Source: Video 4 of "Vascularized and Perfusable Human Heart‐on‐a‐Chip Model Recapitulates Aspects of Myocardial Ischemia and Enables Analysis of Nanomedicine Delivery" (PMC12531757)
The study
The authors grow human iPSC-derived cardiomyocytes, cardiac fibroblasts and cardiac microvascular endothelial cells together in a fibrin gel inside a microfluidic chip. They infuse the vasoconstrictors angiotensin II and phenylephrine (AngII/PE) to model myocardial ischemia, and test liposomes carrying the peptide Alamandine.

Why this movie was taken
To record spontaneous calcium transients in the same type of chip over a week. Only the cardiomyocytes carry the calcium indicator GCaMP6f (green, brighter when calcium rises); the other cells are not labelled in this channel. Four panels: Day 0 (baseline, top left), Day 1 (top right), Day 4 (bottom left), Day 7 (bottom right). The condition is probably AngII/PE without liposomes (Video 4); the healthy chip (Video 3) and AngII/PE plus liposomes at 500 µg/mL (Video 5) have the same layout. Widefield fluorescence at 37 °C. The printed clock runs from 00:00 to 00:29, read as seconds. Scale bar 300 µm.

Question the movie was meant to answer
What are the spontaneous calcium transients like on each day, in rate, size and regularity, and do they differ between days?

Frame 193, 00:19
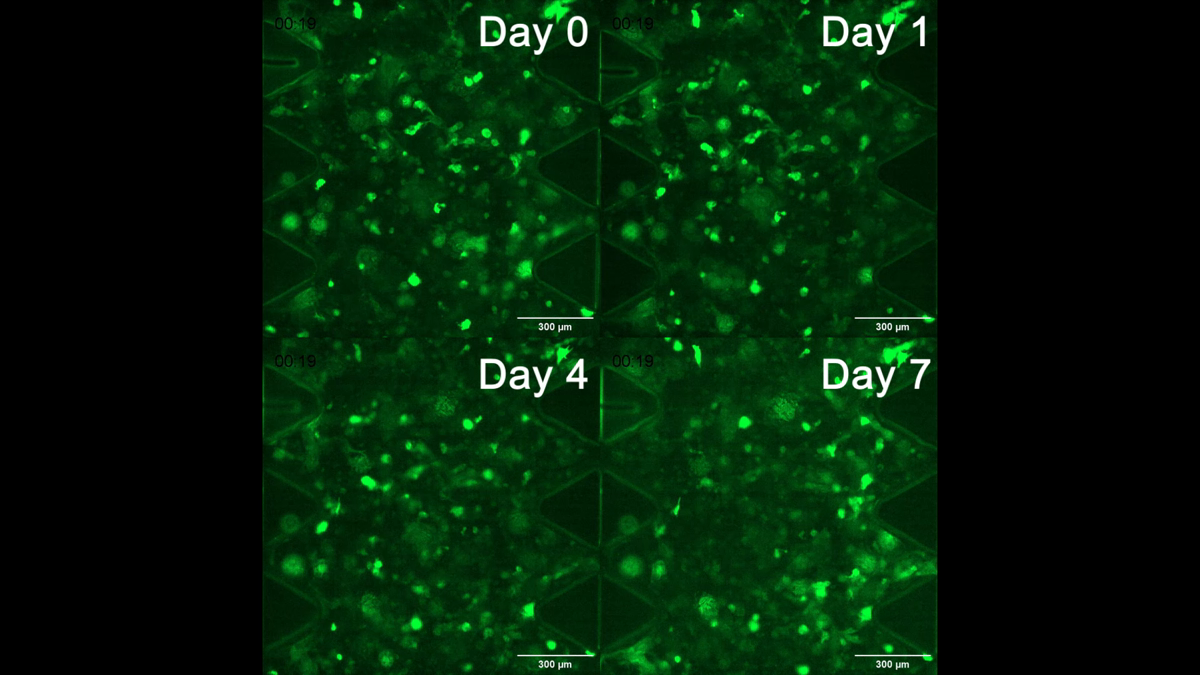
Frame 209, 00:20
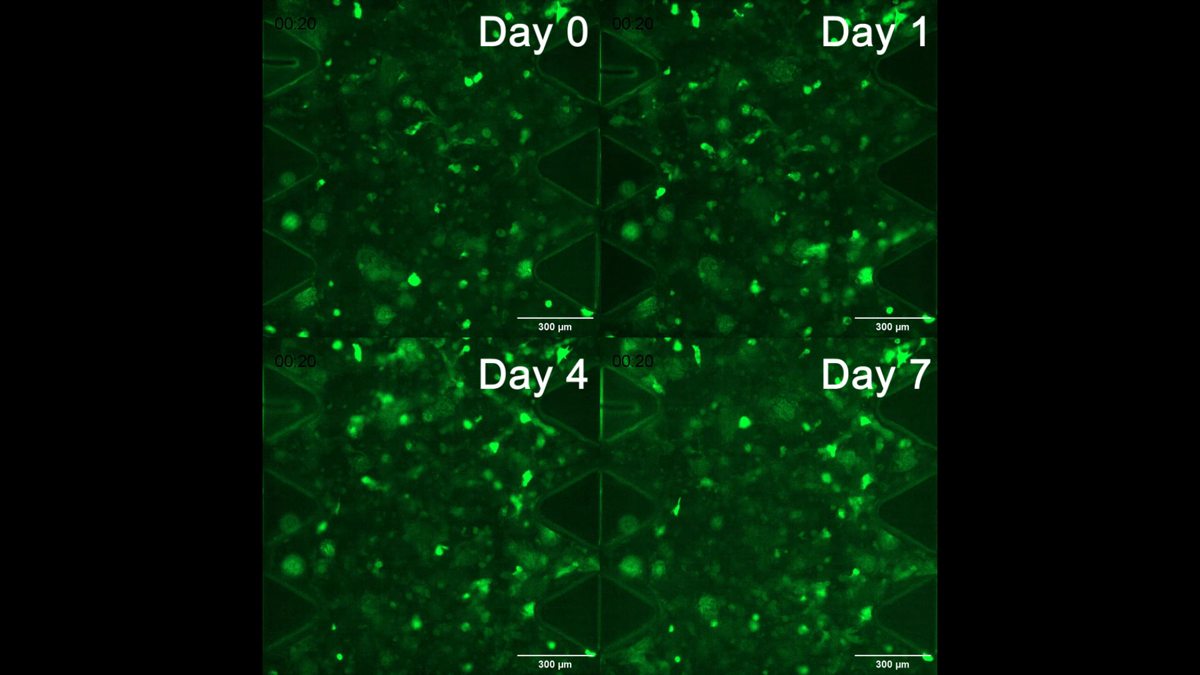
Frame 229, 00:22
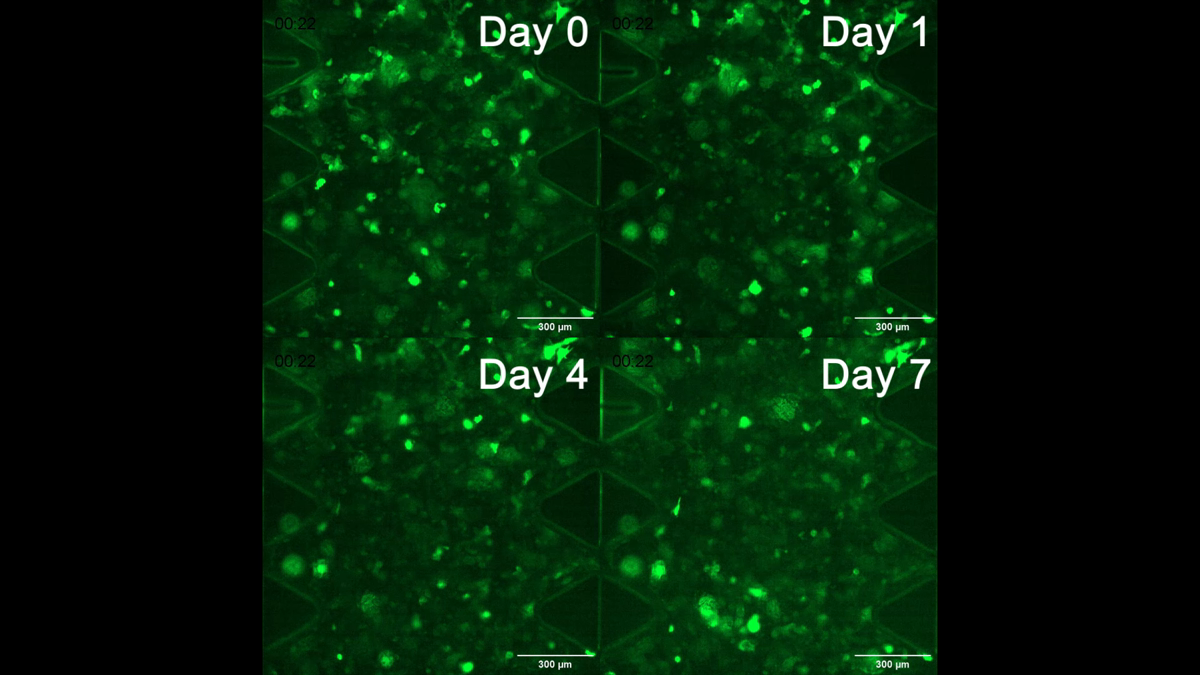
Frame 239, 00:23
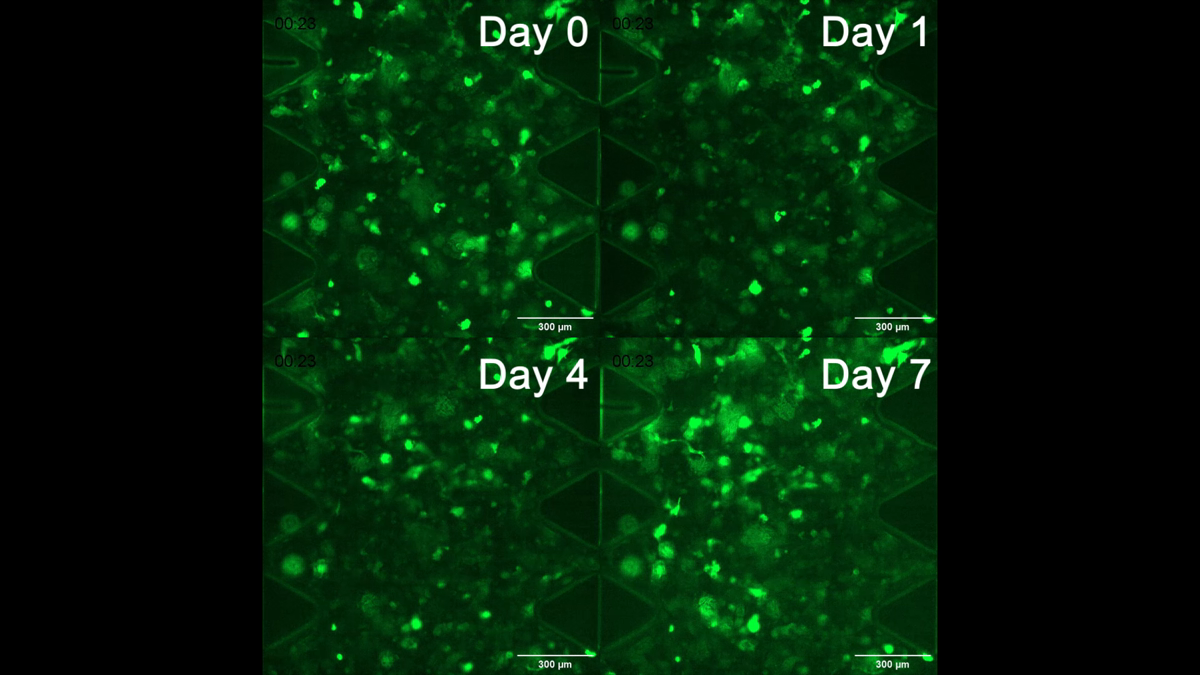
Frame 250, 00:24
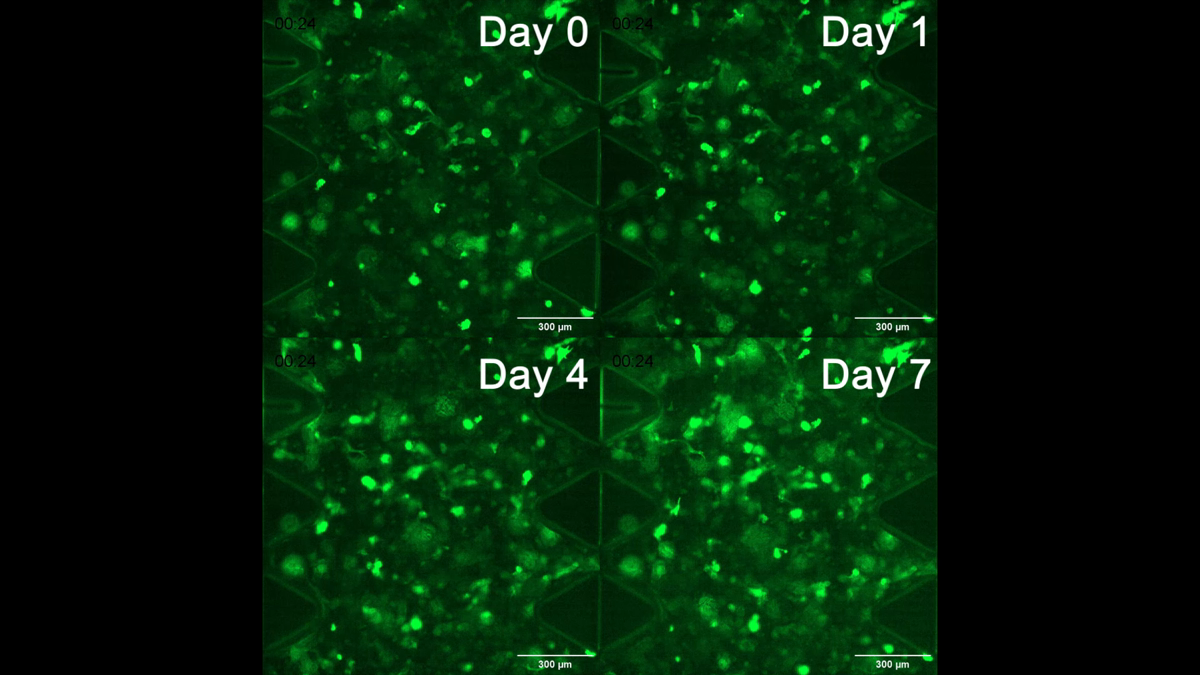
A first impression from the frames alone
A spindle cell goes from quiet to a calcium high lasting several seconds. Seen: the cell is faint for most of the first 18 s, including during the network beats near 4.6 and 13.8 s. It then brightens near 19 s while its surroundings are quiet and stays high past the 23 s network beat, fading only near 27-28 s. Surrounding cells clear calcium with a half-time of about 1.4-1.8 s. A thin cell in the corresponding place on Day 4 also brightens near 16 s. Inference: this could be a long store-release event, failing clearance, an early-afterdepolarization-like plateau, or a second beat at 23 s fusing with the first. AngII/PE act through Gq and could favour IP3-driven release, but the condition is unconfirmed.

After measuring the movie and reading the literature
Two heart cells with unusually long calcium plateaus
A thin cell in a lab-grown heart chip holds its calcium high about three times longer than a typical cell on Day 7, but what is probably the same cell makes shorter plateaus on all earlier days including baseline, and the movie's clock probably runs about ten times too slow.

What could not be tested comes first: there is no voltage record, cell-type stain, blocker or condition label, and only one complete spindle event on Day 7.

The event is real. At frame 191 a spindle cell by the middle left post brightens abruptly while the tissue around it is quiet, stays high and falls after about frame 255. It lasts 73 frames at half height, or 69-73 once clipped pixels are dropped and the neighbours' light is regressed out; a typical cell that day lasts 24. The outline is constant, so focus and movement are unlikely.

It is not a new state on Day 7. At the same registered place, 9 of 9 events on Days 0, 1 and 4 are also slow, 31-44 frames after correction. Identity is less secure on Day 0, where the shape is blurred and bleed strong. The early bumps the first reader saw belong to adjoining cells. A second cell at panel (83, 214) gives 10 of 10 runs of 35-51 frames on Days 0-4 and 2 of 2 of 65-71 on Day 7. Both cells were selected for being long.

The best account is a poorly coupled cell, probably a cardiomyocyte, with habitual long transients, longer still on Day 7, when the whole network is also somewhat slower. Only 1 of 10 onsets is within 5 frames of a neighbour's upstroke, although 4 of 10 follow one within 20 frames, about chance. Long action potentials are inferred.

The strongest rival is that the network beat at frame 226-230 extended a plateau about to end. Its timing fits. The corrected trace shows no upstroke there, but a small re-activation could hide. My earlier claim that the second rise came before the beat was too strong, and most of the 'second hump' is bleed. An AngII/PE-Gq-IP3 cause has little support: plateaus are present at Day 0, though earlier vasoconstrictor exposure is possible.

The clock is doubtful. At the stated 10 ms per frame the period and decay match the paper approximately; by the clock they are several- to tenfold too slow. Time to peak fits less well. The plateau is then probably about 0.7 s, not seven seconds, and the first reader's 1.4-1.8 s clearance is similarly inflated.

The paper averages ROIs and does not describe such cells; Fig S14 could not be viewed. Plateau transients in single iPSC cardiomyocytes are known, including in an ischemia chip and some of its controls (PMC8947267), and in CPVT lines (PMC4550257). What remains new is persistence and lengthening in two cells of one chip.

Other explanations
1. The network beat re-activates or prolongs the spindle's plateau (fused beats), about 30%. For: network upstroke at frame 226-230 falls 34-38 frames after onset, just when a normal 31-44-frame plateau would end. Against: the bleed-corrected trace shows no upstroke at 230 (168-170 falling to 155; upper pixels 144-148 to 138, then 142-146), and in earlier events neighbour beats during a plateau did not double it. The dip may be overcorrection, so a small re-activation is not excluded. My earlier argument that the second rise precedes the network beat is weak: the pre-beat rise is only about 5-7 grey levels.
2. AngII/PE-Gq-IP3 store release, about 7%. Long plateaus already exist at Day 0, and the 4-frame rise looks excitation-like (inferred). Day 0 may already be after vasoconstrictor exposure, so not fully excluded.
3. Non-myocyte from the GCaMP line, about 15%, overlapping with the others as cell identity: over 90% cTnT+, spindle shape, no stain.
4. Failed clearance or dying cell, under 5%: calcium falls to near baseline after frame 255.
5. Clipping, focus, splice, under 3%.

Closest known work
PMC8947267 (opened), nearest: hypoxic hiPSC-CM 'ischemia on-a-chip'; cell Ca2+ traces show plateau abnormality (11-24% of cells in hypoxia, 3% in controls at 7 h), double peaks and irregular phase. Same: plateau transients in human iPSC cardiomyocytes in an ischemia model and in some controls. Differs: hypoxia rather than AngII/PE, and the passages read do not follow a cell for days. Left as new: 2 cells keeping the trait at the same place for a week and lengthening on Day 7.
PMC4550257 (opened): AnomalyExplorer; double peaks 29-34% and plateau 6-15% of abnormalities in iPSC-CM traces. Differs: CPVT lines, software paper.
PMC3069979 (opened): functional IP3-releasable pool in hiPSC-CMs; makes the Gq idea possible but shows no plateaus in the passages read.
Not opened, abstracts or titles only: PMC5483019 (early afterdepolarizations in low potassium), PMC11380975 (cell-to-cell action potential heterogeneity).

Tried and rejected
Clipping, focus and splice as causes. Neighbour bleed: explains the early bumps and much of the second hump, not the frame-191 onset nor the duration. Day 7-only event: rejected. Simple fusion of two full transients: no upstroke after correction, but re-activation stays a rival. First ROI scan missed the spindle and was replaced. The five-component NMF split the Day 7 spindle into two anticorrelated parts and is not used for durations. A 195-frame cluster at (318, 75) is a near-saturated fast cell. Naming the condition from rate or amplitude: contradictory.

